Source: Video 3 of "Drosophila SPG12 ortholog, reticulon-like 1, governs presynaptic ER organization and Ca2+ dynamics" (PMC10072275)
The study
The authors use third-instar Drosophila larvae to ask whether Rtnl1, a protein that shapes the endoplasmic reticulum (ER) and is related to a human hereditary spastic paraplegia gene, matters for calcium and transmission at motor nerve terminals. They compare wild-type and Rtnl1 mutant larvae.

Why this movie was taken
It is the wild-type recording of spontaneous activity, with no nerve stimulation. The larva is dissected open, and one neuromuscular junction on muscle 1 (Type Is, segments A4-A6) is filmed by widefield fluorescence. Green is SynapGCaMP6f, a calcium sensor in the postsynaptic muscle membrane, brighter when calcium rises. The larva also carries the ER marker tdTom::Sec61β in the motor neuron, which the paper assigns to magenta; no magenta is evident in the first and last frames. The methods give 50 frames per second for this kind of recording. The printed clock runs from 00:00 to 00:19, read here as seconds. Single panel; scale bar 10 µm.

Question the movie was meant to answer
In an unstimulated wild-type junction, does postsynaptic calcium change over time, and if so where, how often and by how much?

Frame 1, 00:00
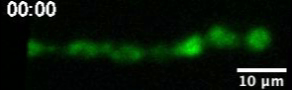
A motor axon ends on muscle 1 as a string of boutons, and the muscle membrane folded around each one carries the calcium sensor, so the postsynaptic side of the synapse outlines the chain of swellings, each a few micrometres across, joined by faint narrow necks. In fly larvae, each bouton holds many active zones facing clusters of glutamate receptors. Even without an action potential, a vesicle occasionally fuses; its glutamate opens the receptors just opposite, and because these pass calcium as well as sodium, a brief, local calcium rise follows in the muscle. SynapGCaMP6f, held near these receptors, can therefore report release site by site. With the nerve unstimulated, this recording asks how often and where such events occur in a wild-type terminal, as a reference for Rtnl1 mutants, whose altered axonal ER might change presynaptic calcium handling and release.

At the start, the sensor glows moderately around most boutons, consistent with resting calcium. One mid-chain bouton is clearly brighter, most strongly along one edge, while its neighbour across the next neck is dimmer. That could be a spontaneous release event caught in progress, or simply more sensor or thicker folded membrane there; only a subsequent decay would separate these.

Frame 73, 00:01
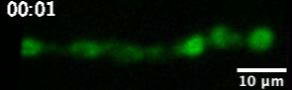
The muscle begins to be pulled while the terminal shows its first small, local postsynaptic calcium rises. The neck between the second and third boutons brightens by about 70% from 0.5 s, then falls by half within about 0.4 s of its peak. A spot on the neck beside the cut-off bouton rises more weakly before that and fades. In this paper's stimulated wild-type recording, the same sensor takes about 0.5 s to lose half its evoked signal, so these time courses suit single vesicles opening receptors at one site.

The bright bouton loses some initial brightness but stays strongest, so most of its signal is probably standing, from denser sensor or thicker folded membrane. Over the first 0.8 s the whole chain dims by about a seventh, as the mutant recording also does at its start, which suggests bleaching or sensor photoswitching rather than calcium leaving. The third bouton dims more, and before the tissue moves, so displacement did not cause it.

At about 1 s the tissue shifts 2 µm away from the cut-off end in a quarter of a second. The last bouton brightens by over a third, starting just before, and the chain as a whole by about 8%. An action potential in this neuron should more than double it, so the motor neuron probably did not fire.

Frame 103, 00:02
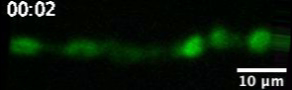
The muscle is still being pulled: over 0.6 s the terminal travels about 2 µm further from its starting place, away from the cut-off end, measured against the edge of the recorded area. The cut-off bouton comes further into view at nearly unchanged brightness, so its larger area is not a calcium rise.

No bouton gives a clear calcium transient here. The third and smaller dim boutons lose about a quarter of their signal together and blur, and the bouton beyond the bright one and its lobe also dim. A drift out of focus during the pull explains this shared fall best, although the third bouton may also be clearing calcium from a small rise at about 1.2 s. The bright bouton keeps its level, two seconds after the start, which supports a standing signal from denser sensor or thicker folded membrane.

Nothing brightens along the whole terminal, so whatever pulls the muscle is probably not this motor neuron. The streaks appearing beyond the last bouton are alignment fill.

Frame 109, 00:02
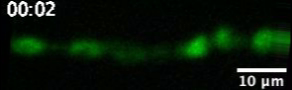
The muscle carries the terminal on by another 1 µm in just over 0.1 s, away from the cut-off end. All the boutons move together with nearly unchanged spacing, so this is bodily displacement.

The second bouton gives a candidate for spontaneous release during this step. Its end facing the cut-off bouton brightens by roughly half within about 0.1-0.2 s, over a region about 2 µm across, while the rest of the bouton changes much less. A vesicle's glutamate opening the receptors opposite one site would produce this, but the tissue is moving, so a local return to focus remains possible.

The bright bouton and the last one dim slightly, and the last is carried to the border, where its streaks strengthen as alignment fill. If this motor neuron had fired, every bouton should have brightened together, and none of the others does. The pull is therefore probably imposed on the terminal, by neighbouring muscle or by another input to this one, although the frames cannot identify its source.

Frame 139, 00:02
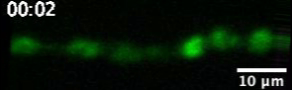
The muscle starts to recoil, bringing the terminal back by nearly 1 µm over 0.6 s, while local calcium signals come and go. The small lobe beside the bouton beyond the bright one brightens by about 65% in 0.3 s and then starts to lose signal. The second bouton's side toward the third rises by about 30% in 0.2 s and falls by half in a further 0.2 s. Neighbouring membrane does not follow either change, so single-vesicle release is the likelier cause of both.

The bright bouton also brightens, by about 20%, but it does not decay. It rises in the same step as the lobe, so a partial return to focus after the pull may explain that lasting part. The third and smaller dim boutons recover slowly and together, which also suits focus.

As the last bouton withdraws from the border, its outline returns and the streaks fade. No rise spans the whole chain, so the motor neuron gives no sign of firing; the slow return after a fast pull suggests passive elastic recoil.

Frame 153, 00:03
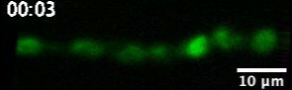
The smaller dim bouton shows the clearest spontaneous calcium rise so far. Starting at about 2.9 s, its centre brightens by some 60-70% within about 0.2 s, over a region about 2 µm across. That is the speed and extent expected when one vesicle's glutamate opens the receptors opposite one release site and calcium then spreads locally in the muscle. The neighbouring third bouton rises only slightly.

The second bouton falls by nearly a fifth over the same 0.3 s and the lobe beyond the bright bouton continues to fade after its earlier rise. The lobe's fall suits calcium being cleared; the second bouton's may be partly clearance and partly defocus. The bright bouton stays at its higher level without decay, so its earlier step was probably not a single release event.

The muscle keeps recoiling slowly: the boutons and the image edge both move away from and toward each other by under 1 µm as alignment follows the tissue, leaving a net return of only about 0.4 µm. Such a small movement is a poor explanation for a sharp rise in one bouton.

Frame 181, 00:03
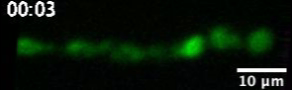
Several sites along the terminal now signal in turn, as spontaneous release would. The smaller dim bouton loses half its rise within about 0.3 s of its peak and is back near its starting level by the end, completing a calcium transient. At about 3.2 s two separate spots brighten together, one on the neck between the second and third boutons, which more than doubles, and one at the second bouton's end toward the cut-off bouton. They are some 6 µm apart and the membrane between them hardly changes, so two nearly coincident vesicles are likelier than focus, though a shared focal shift cannot be excluded.

A smaller rise follows in the third bouton at about 3.4 s. In the last moments the neck beside the cut-off bouton begins to brighten sharply as well.

Meanwhile the muscle recoils smoothly by about 1 µm. That steady motion has no steps matching these separate onsets. The bright bouton keeps its strong standing signal, and no rise spans the whole chain, so the motor neuron shows no sign of an action potential.

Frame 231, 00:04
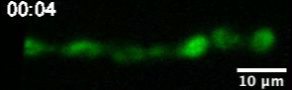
The second bouton becomes the most active site, probably through several spontaneous releases in quick succession. From about 4.3 s its membrane brightens first in the middle, then on the flank toward the cut-off bouton, then on the side toward the third, and the whole bouton ends about a third brighter, with the signal forming an arc. Rises at separate points over 0.3 s suit several vesicles better than one, or than a single shift of focus. The smaller dim bouton begins its own quick rise at the very end.

Elsewhere, earlier transients are finishing: the necks beside the cut-off and second boutons peak and lose about half their signal in roughly 0.4 s. At about 4.1 s the last bouton brightens by some 45% at its outer edge, again over about 2 µm, which a single release there would explain.

The muscle recoils by about 0.8 µm over this second, slowly and smoothly. The image edge advances more than the boutons move, so cropping shrinks the cut-off bouton. No rise covers the chain at one moment, so there is still no sign of motor-neuron firing.

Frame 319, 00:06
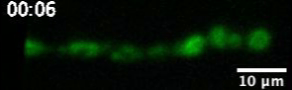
Spontaneous calcium rises continue at several boutons while the muscle recoils slowly, by less than 1 µm in nearly two seconds. The second bouton's arc declines over about 0.7 s, as calcium would after a burst of releases in succession, with one brief further rise near 5.8 s.

At about 5.2 s the third bouton's side toward the bright bouton brightens by some 75%, over about 2 µm, and falls by half within 0.4 s of its peak. Its surroundings do not change with it, so a single vesicle is the best explanation. The last bouton's inner edge rises in the next 0.1 s and decays at a similar rate, probably a separate event.

From about 6 s the bouton just beyond the bright one recovers from a low level, in two steps at neighbouring points, and by the end its core is more than half brighter. The lobe beside it also strengthens, so focus may contribute, but rises this fast at separate points suit spontaneous release. The bright bouton dims gradually by about a fifth, which bleaching or focus could explain. Nothing brightens along the whole terminal at once.

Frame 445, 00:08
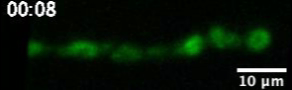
The terminal is clearly releasing transmitter spontaneously, while the muscle is now almost still, drifting about 0.6 µm in 2.5 s. At about 6.8 s the smaller dim bouton and the third bouton's far side brighten; the third's rise halves in 0.3 s, while the smaller bouton climbs again and stays high for nearly a second, probably from repeated release. At 7.5 s the bright bouton's side toward it rises by about 60% and halves in 0.3 s, which accounts for the bouton seeming to extend and then round up.

Between 7.7 and 8.1 s, the neck beside the second bouton doubles, its opposite flank follows, and the third bouton's centre doubles within about 0.2 s; each then fades over 0.5-0.8 s. Near 8.7 s the second bouton and the lobe beyond the bright one rise at almost the same moment.

These changes are confined to spots about 2 µm across, rise faster than they fall, and occur at different boutons at different times. Focus should produce falls as sharp as the rises. One vesicle's glutamate opening local receptors fits better. No rise covers the whole chain, so none requires the motor neuron to fire.

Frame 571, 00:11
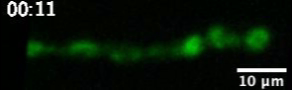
Spontaneous release continues from one bouton after another, with the muscle nearly still. The second bouton stays strong until about 9.3 s and then declines. At about 9.0 s the third bouton's side toward it rises by half and fades within 0.2 s; the last bouton's inner side follows at about 9.4 s; and at 9.8 s the smaller dim bouton nearly doubles, losing half that rise in about 0.5 s.

Around 10.4 s a spot on the third bouton's side toward the bright bouton brightens by about three-quarters within 0.3 s, then halves in under 0.4 s. One vesicle's glutamate opening the receptors opposite a single active zone would produce just such a confined rise and decay. At 10.7 s the second bouton brightens by half, with a slower fall, so more than one release may have contributed there.

The third bouton loses its filled outline and shows separate spots, as expected when its membrane signals point by point rather than evenly. The bright bouton becomes compact but stays strong. The tissue moves less than 0.5 µm, too little to explain these separate onsets, and without a chain-wide rise the motor neuron appears silent.

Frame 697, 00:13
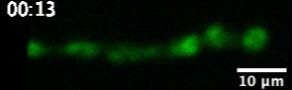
The third bouton is the main site of spontaneous release in this interval. Its centre brightens by about three-quarters at 11.5 s and again at 12.1 s, each time within about 0.3 s, and each rise halves in a further 0.3 s. At 13.2 s a spot on its side toward the bright bouton repeats this more weakly, and a spot on its opposite side comes up soon after. Repeated use of neighbouring points suits several active zones along one bouton, or one site releasing more than once.

The far boutons signal too: the lobe beside the bouton beyond the bright one rises by half at about 12.7 s and fades over roughly 0.4 s, and that bouton brightens by half at 13.4 s, fading as fast.

At 13.8 s the second bouton and the bright bouton's side toward the smaller one brighten together. They are over 15 µm apart and the third bouton between them does not follow, so two independent releases are likelier than an action potential. The bright bouton's body dims and recovers slowly, which focus could explain. The tissue shifts by less than 1 µm over 2.5 s, without steps.

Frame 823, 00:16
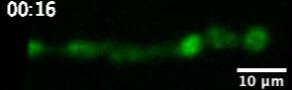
Spontaneous rises continue, and the bright bouton now adds a longer-lasting one. Its extension toward the smaller dim bouton fades over about 0.8 s, completing the transient that began just before. At about 14.8 s the bright bouton's body brightens by about a quarter in 0.3 s, climbs a little further, and stays high for over a second. One vesicle's glutamate should clear faster, so repeated release at several of its sites, sharper focus or a sustained local calcium rise are all possible.

The lobe beyond it rises by about three-quarters at 14.6 s, losing half that within 0.3 s, which suits a single release. The third bouton shows two spots around 15 s that fade again. The last bouton falls by about a quarter from 13.9 s, then brightens at its outer edge at about 15.3 s, with little decay over the next second. The neck beyond the second bouton rises more gradually between 15.4 and 15.9 s, and at 16.3 s the second bouton rises by about 40% and fades quickly.

The tissue moves by under 0.5 µm. The rises come at different places and moments, so this motor neuron shows no sign of firing.

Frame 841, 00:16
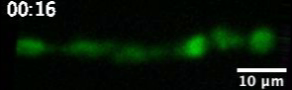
The muscle is moving faster, carrying the terminal away from its cut-off end, while the synapses stay near rest. In under half a second the boutons slide about 1 µm that way with almost unchanged spacing, while the image edge moves over 2 µm in the opposite direction. If alignment is compensating, the muscle probably moved about 3 µm, mostly as a bodily shift. The cut-off bouton therefore lengthens as more of it enters view, without a clear calcium rise.

The bright bouton dims slightly and gradually, and the second softens and spreads, while the bouton beyond the bright one becomes a little more compact. These small, opposed changes accompany the movement and suit focus better than quantal release. The last bouton is steady.

Without a chain-wide rise, firing of this motor neuron probably did not cause the movement. In fly larvae muscle 1 also receives Type Ib input, so contraction driven by that neuron, or by neighbouring muscles, is possible but untested here.

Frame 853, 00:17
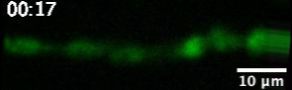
The muscle is still carrying the terminal away from its cut-off end, and no synapse shows a quantal event. Over about a quarter of a second the boutons end only about 0.5-1 µm nearer that end, but the image edge moves roughly 2.5 µm the same way. If alignment is compensating, the tissue moved about 2 µm further in its original direction, adding to the previous shift. Bouton spacing changes little, so this is mainly bodily displacement, such as a pull from contracting muscle nearby, rather than local shortening.

The cut-off bouton again lengthens as more enters view, while the last bouton is carried past the opposite border. Its bright extension is alignment fill, not calcium entry. The bright, second and neighbouring boutons dim slightly and gradually, which suits blur or defocus better than falling calcium.

Nothing rises along the whole chain, so this motor neuron shows no sign of firing, although the motion could hide a small spontaneous release event.

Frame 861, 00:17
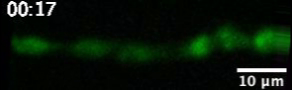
The muscle has nearly stopped pulling on the terminal, about 5.6 µm from where this pull began. Over the last 0.16 s all the boutons shift roughly 1.5 µm away from the cut-off end, but the image edge shifts by almost the same amount and the cut-off bouton neither gains nor loses length. Most of this step is therefore alignment, with little new tissue movement, and the pull has paused without recoiling.

The bright bouton dims by about another tenth and has lost about a quarter of its signal since the fast movement started. It falls with the motion, while the last bouton gains slightly, so tilt or defocus is likelier than a drop in calcium.

The bouton beyond the bright one gains several small spots within the same short time. Glutamate from one vesicle could brighten one such spot, but several emerging together, with little gain in total brightness, better fit its folded membrane coming into focus. A small release event among them cannot be excluded. Nothing rises chain-wide, so this motor neuron still shows no sign of firing.

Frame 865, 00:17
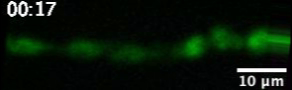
The second bouton begins to brighten, by about a fifth in its centre over this short interval of about 0.08 s. The bright bouton and its neighbour barely change, so the rise is local, and its speed suits the start of a spontaneous release event. The tissue is almost stationary, though alignment is jumping, so a few more frames are needed to judge it.

On the bouton beyond the bright one, the small spots blur within about 0.04 s and only partly re-form. SynapGCaMP6f should take far longer than that to lose calcium after a vesicle's glutamate has opened receptors, so those spots were probably membrane detail sharpened by focus or image processing.

The boutons slide over 1 µm toward the cut-off end, but the image edge moves nearly as far with them and the cut-off bouton keeps its length, so most of this step is alignment, not recoil. The bright bouton keeps its standing signal, and the line that intensifies beyond the last bouton is alignment fill. No chain-wide rise points to motor-neuron firing.

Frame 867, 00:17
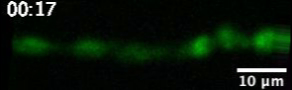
The second bouton goes on brightening, by a little under a tenth in about 0.04 s, while the bright bouton and its neighbour stay within ordinary frame-to-frame variation. That continues the local rise just begun and favours calcium entering at one site, since neither neighbouring bouton rises equally and the third even dims slightly.

All the boutons shift about 1.3 µm away from the cut-off end, but the image edge shifts almost equally and the cut-off bouton keeps its length. This reverses the previous step by a similar amount, so the alignment is jumping back and forth over nearly stationary tissue, which supports the view that the muscle's pull has paused. Because the second bouton brightens through both directions of the jump, the jump itself is unlikely to cause the rise.

The bouton beyond the bright one does not regain the spots considered earlier as possible release. No brightening runs along the chain as motor-neuron firing would require.

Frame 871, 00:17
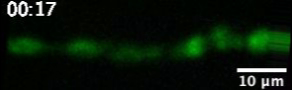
The second bouton's calcium signal reaches about 45% above its level 0.2 s earlier, probably a spontaneous release event near its peak. The rise has been steady through opposite jumps of the alignment, and the third bouton beside it has dimmed slightly, so a shared change of focus is the weaker explanation. The smaller dim bouton also brightens, by about a quarter in this 0.08 s, and separates more clearly from the third; that could be a second, smaller release, though its signal is weak.

The bouton beyond the bright one resolves weakly into two spots with no gain in brightness, as focus or frame-to-frame variation would produce.

The boutons slide about 1.2 µm toward the cut-off end and the image edge moves nearly as far the same way, so alignment accounts for most of the step. The cut-off bouton shortens very slightly, so a small recoil of the muscle may be starting. The bright bouton keeps its standing signal, and without a chain-wide rise there is still no sign of motor-neuron firing.

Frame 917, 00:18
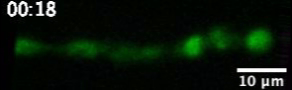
The muscle is now recoiling from its pull while the terminal goes on releasing spontaneously. Measured against the image edge, the tissue slides back about 1.7 µm in 0.9 s at a fairly even pace, recovering more than a third of the displacement. A quick pull followed by a slower return would suit contraction and relaxation of nearby muscle, though the source remains unseen.

The second bouton holds its raised signal for about 0.3 s and then loses most of it by 18 s, completing a calcium transient, perhaps prolonged by a second release. At about 17.7 s the bright bouton's edge toward the bouton beyond it brightens by over a third in 0.3 s, together with the neck there, and stays high; repeated release or improving focus could do that. The smaller dim bouton rises by about 40% over a similar time just afterwards and then declines.

The last bouton returns inside the recorded area, so its outline becomes complete and the fill streaks fade. The third bouton weakens slightly. No rise covers the whole chain, so the motor neuron shows no sign of firing.

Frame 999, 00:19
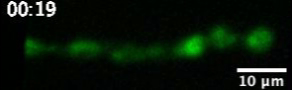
The terminal ends the recording still releasing spontaneously, as the muscle keeps recoiling. At about 18.9 s the second bouton's end toward the cut-off bouton nearly doubles and the neck beside it more than doubles in the same 0.3-0.4 s, then both fall by half in about 0.3 s. The active stretch is about 5 µm long, so it probably includes more than one release site. At 19.1 s the third bouton's centre rises by about 80% and then declines more slowly.

The bright bouton strengthens by about a quarter during the last second, and from 19.5 s its side toward the smaller dim bouton brightens by three-quarters in 0.4 s. The fast, confined part suits release there; the slower part could be focus or repeated release, and the recording stops before a decay could separate them.

The tissue returns by another 2 µm over 1.6 s, at a nearly even pace, and has now recovered about three-quarters of its displacement. That slow, smooth motion cannot explain separate onsets at different boutons. None of these rises runs along the whole chain, so the motor neuron itself seems silent while single vesicles escape from its terminals.

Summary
A motor axon ends on muscle 1 as a chain of boutons, and SynapGCaMP6f in the muscle membrane reports calcium entering through glutamate receptors. Over 20 s without stimulation, small calcium rises come and go at one bouton or neck after another: for example the smaller dim bouton at 2.9 s, the third bouton at 5.2, 8.1, 10.4 and 12.1 s, the neck beyond the second bouton at 7.7 s, and the second bouton at 18.9 s. Each is about 2 µm across, rises within about 0.1-0.4 s and usually falls by half within 0.2-0.6 s. They are best explained as spontaneous release of single vesicles. One bouton also keeps a strong standing signal throughout.

The muscle is pulled twice as well. Measured against the image edge, the tissue is displaced nearly 5 µm between 1.0 and 2.2 s and recoils over several seconds, then is displaced about 5.6 µm between 16.4 and 17.1 s and has recovered about three-quarters of that by the end. The terminal shows no strong chain-wide calcium rise with either pull.

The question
Yes: postsynaptic calcium changes repeatedly, at every bouton, without spreading along the terminal. Counting only clear local rises (more than about a quarter above their local level), there are nearly 60, or about 3 per second for this stretch of terminal, against only 3 equally fast falls. From 7 to 16 s, when the tissue is nearly still, there are 30 rises and no such falls. Focus changes should give both. Typical rises are about 50% above the local level, and the largest on dim necks more than double it. The second and third boutons give the most.

The largest chain-wide rise, at 1.0 s with the first pull, is only about 8%; in the paper's stimulated wild-type recording one stimulus raises the same sensor by about 150-170%. The motor neuron therefore almost certainly did not fire. The count is approximate: every second frame was examined, overlapping or weak events merge or escape, and events during the pulls are less certain. In other work, individual synapses release spontaneously only rarely (PMC8752601), so this rate is probably shared among many. The mutant recording shows local rises of the same shape, but one junction of each cannot show whether Rtnl1 changes their rate or size.

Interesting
1. The bright bouton's side toward its smaller neighbour brightens at 7.5, 13.8 and 19.5 s. The first two rises halve within about 0.3-0.5 s; the movie ends before the third can decay. One or a few active zones there may release repeatedly. I am fairly confident of the repeats but not that one site makes them. Longer recording with active zones mapped afterwards would show it, and blocking glutamate receptors should abolish all these rises.

2. Some rises last a second or more, in the bright bouton from 14.8 s and the last bouton from 15.3 s. Repeated release, slow calcium clearance and focus are all possible. Fast volumetric imaging with a calcium-insensitive membrane marker would separate them, and would also show whether the bright bouton's standing signal is denser sensor or higher resting calcium.

3. The two pulls occur without firing in this Type Is terminal. Muscle 1 also has a Type Ib input (PMC6385990), so contraction driven by that neuron, or by neighbouring muscles, is possible. I am confident of the movement, but not of its source. Imaging Ib and Is terminals together, then silencing each input, would test this.

